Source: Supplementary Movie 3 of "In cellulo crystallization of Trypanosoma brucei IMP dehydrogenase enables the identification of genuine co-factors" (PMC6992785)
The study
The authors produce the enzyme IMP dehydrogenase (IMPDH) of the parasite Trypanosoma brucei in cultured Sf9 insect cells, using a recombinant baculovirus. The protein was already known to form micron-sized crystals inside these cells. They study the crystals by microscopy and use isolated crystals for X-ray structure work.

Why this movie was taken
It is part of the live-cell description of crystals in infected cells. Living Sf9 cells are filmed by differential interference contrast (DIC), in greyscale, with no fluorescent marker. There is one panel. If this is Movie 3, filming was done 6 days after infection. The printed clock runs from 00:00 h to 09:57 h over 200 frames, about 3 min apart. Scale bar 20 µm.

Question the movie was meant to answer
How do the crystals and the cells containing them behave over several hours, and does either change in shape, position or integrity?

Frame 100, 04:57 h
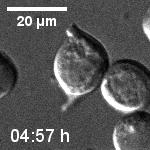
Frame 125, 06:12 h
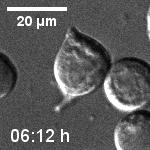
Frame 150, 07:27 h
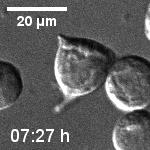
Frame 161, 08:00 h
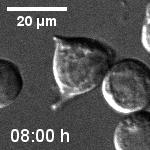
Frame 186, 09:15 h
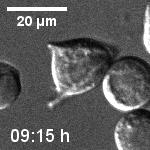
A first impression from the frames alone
Folding of the broken rod nearly stalls, then speeds up again hours later. Frames: by my estimates the tip gap falls only from about 29 to 28 µm between 04:57 and 06:12 (about 1 µm/h). It then falls to about 25 µm by 07:21 and from about 23.5 to 20 µm between 07:57 and 09:15 (nearer 2.5-3 µm/h), and slows again to about 19 µm at 09:57. Established: passive viscoelastic relaxation under a constant load normally decelerates. Inference: a second phase suggests renewed active contraction, slip or a second yielding at the joint, loss of an internal obstacle such as the nucleus, or fragment growth that changes the leverage. The third corner becomes distinct around 06:30-06:48, as closing resumes, which may be one linked event. The notes call the stall a pause without asking why it ended.

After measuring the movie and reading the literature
Growing crystal pieces hide most of the folding
In the one cell where it could be measured, the two ends of a protein crystal that snapped inside an insect cell stopped approaching each other for over an hour, but the halves paused folding for only about half an hour and their growth hid the rest.

A needle-shaped protein crystal snaps inside a living insect cell at about 4.3 h and its halves fold together like a closing hinge. The first reader saw the distance between the two ends almost stop shrinking from about 5 to 6.2 h, then shrink again, and suggested that folding had stalled and restarted.

What is missing comes first. This is one break in one cell, without depth information or drug treatment. The only other filmed break is followed for about 69 minutes, too short to compare, and was judged by eye. Cause is untested.

The distance measurement holds. It falls about 0.5 µm/h in the plateau and 2.5-3.3 µm/h afterwards, with a kink near 6.4-6.8 h.

The reading as a folding stall holds only in part. Distance between the ends depends on both hinge angle and arm length, and both arms lengthen in projection: 16.7 to 22.6 and 21.0 to 28.8 µm by my tracking, 15 to 24 and 22 to 29 µm in Supplementary Fig. 1b, which shows this very cell. When I hold arm length fixed and keep only the measured angle, the ends would have approached at about 2.0-2.7 µm/h during the plateau instead of 0.3. So most of the plateau is growth offsetting closure. Steady growth plus steady closing, with no event, already yields slow and then faster shortening.

Three results go against a purely geometric account. The angle is flat, within wide error, for about half an hour at 4.95-5.45 h. Closing at 6.4-7.5 h is faster than at 4.95-6.2 h for all six tracker settings. The no-event model fits worse than a kinked line and misses the final slowing. A short real pause is therefore possible, but folding restarts at about 5.4 h, roughly an hour before the distance shows it. The upper tip changes from blunt to pointed during this period, which limits precision.

By figure and caption this file is the paper's Movie 2, begun 4 days after infection, not Movie 3.

The nearest known result is the source paper itself, PMC6992785, which reports the break and continued growth of the pieces but, in what I read, no folding time course. What remains new is a small, uncertain pause in one cell. Tracking hinge angle and arm length in 3D over several breaks would decide it. Interest is low.

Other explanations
1. A true hinge pause, then renewed closing by contraction, slip or second yielding. For: angle flat at about 4.95-5.45 h; apex angle fit prefers a knee at 5.3 h only slightly (BIC 102.5 vs 103.9); faster at 6.4-7.5 h. Against as cause of the whole plateau: closing is under way about 1 h before the gap resumes. About 15% as main cause; about 50% that a short pause is real. The mechanism is untested.
2. Upper arm starts lengthening late. Apex length is roughly flat (about 16-17 µm) to 6.4 h, then +2.3 µm/h, near when the third corner sharpens. Against: its interval-fit slope at 4.95-6.2 h is already about +1.0 µm/h, and the blunt tip narrows between frames about 100 and 140, so the landmark changes. About 30% as a contributor.
3. Late shortening by an arm tilting out of plane. Against: projected arms lengthen. About 3%. Early tilt levelling out and mimicking growth cannot be excluded, about 10%.
4. Obstacle released. The right-hand neighbour stays within about 2 px and the joint slides past gradually (coarse). The nucleus was not identified, so its loss is untested. About 5%.
5. Drift or brightness: excluded for a separation.

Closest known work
PMC6992785 (source, opened): nearest. Same cell, break and arm growth at two times. Left over: the angle-versus-gap time course and the possible half-hour pause.
PMC10894269 (opened by passages): intracellular crystals including IMPDH can exceed the cell several fold; nothing in those passages on folding of broken crystals.
PMC11961387 (opened by word search): living insect-cell crystal protocol; no match for break, bend, deform or membrane tension.
PMC7534541 (opened by passages): cites Schönherr et al. 2015 for luciferase crystals degrading and reassembling in a living cell; that paper was not found or opened.
PMC3579816 (abstract only, not opened): protrusion force relaxation fits a standard linear solid; no growing rod.

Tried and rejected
Single exponential and line for the gap. Fixed arms with constant closing rate (0.50 µm residual). Line-intersection arm lengths after about 8.3 h, because the curved upper edge throws the apex too far right. Angle fits in a check had a units error (degrees converted twice) and were redone in a check. First angle script failed. My earlier statement that there was no stall at all was narrowed after a check. One of six tracker settings (threshold 0.5) loses late upper-arm growth (+0.28 µm/h at 7.95-9.25 h); the other five agree. The MOESM4 break was judged only by eye.

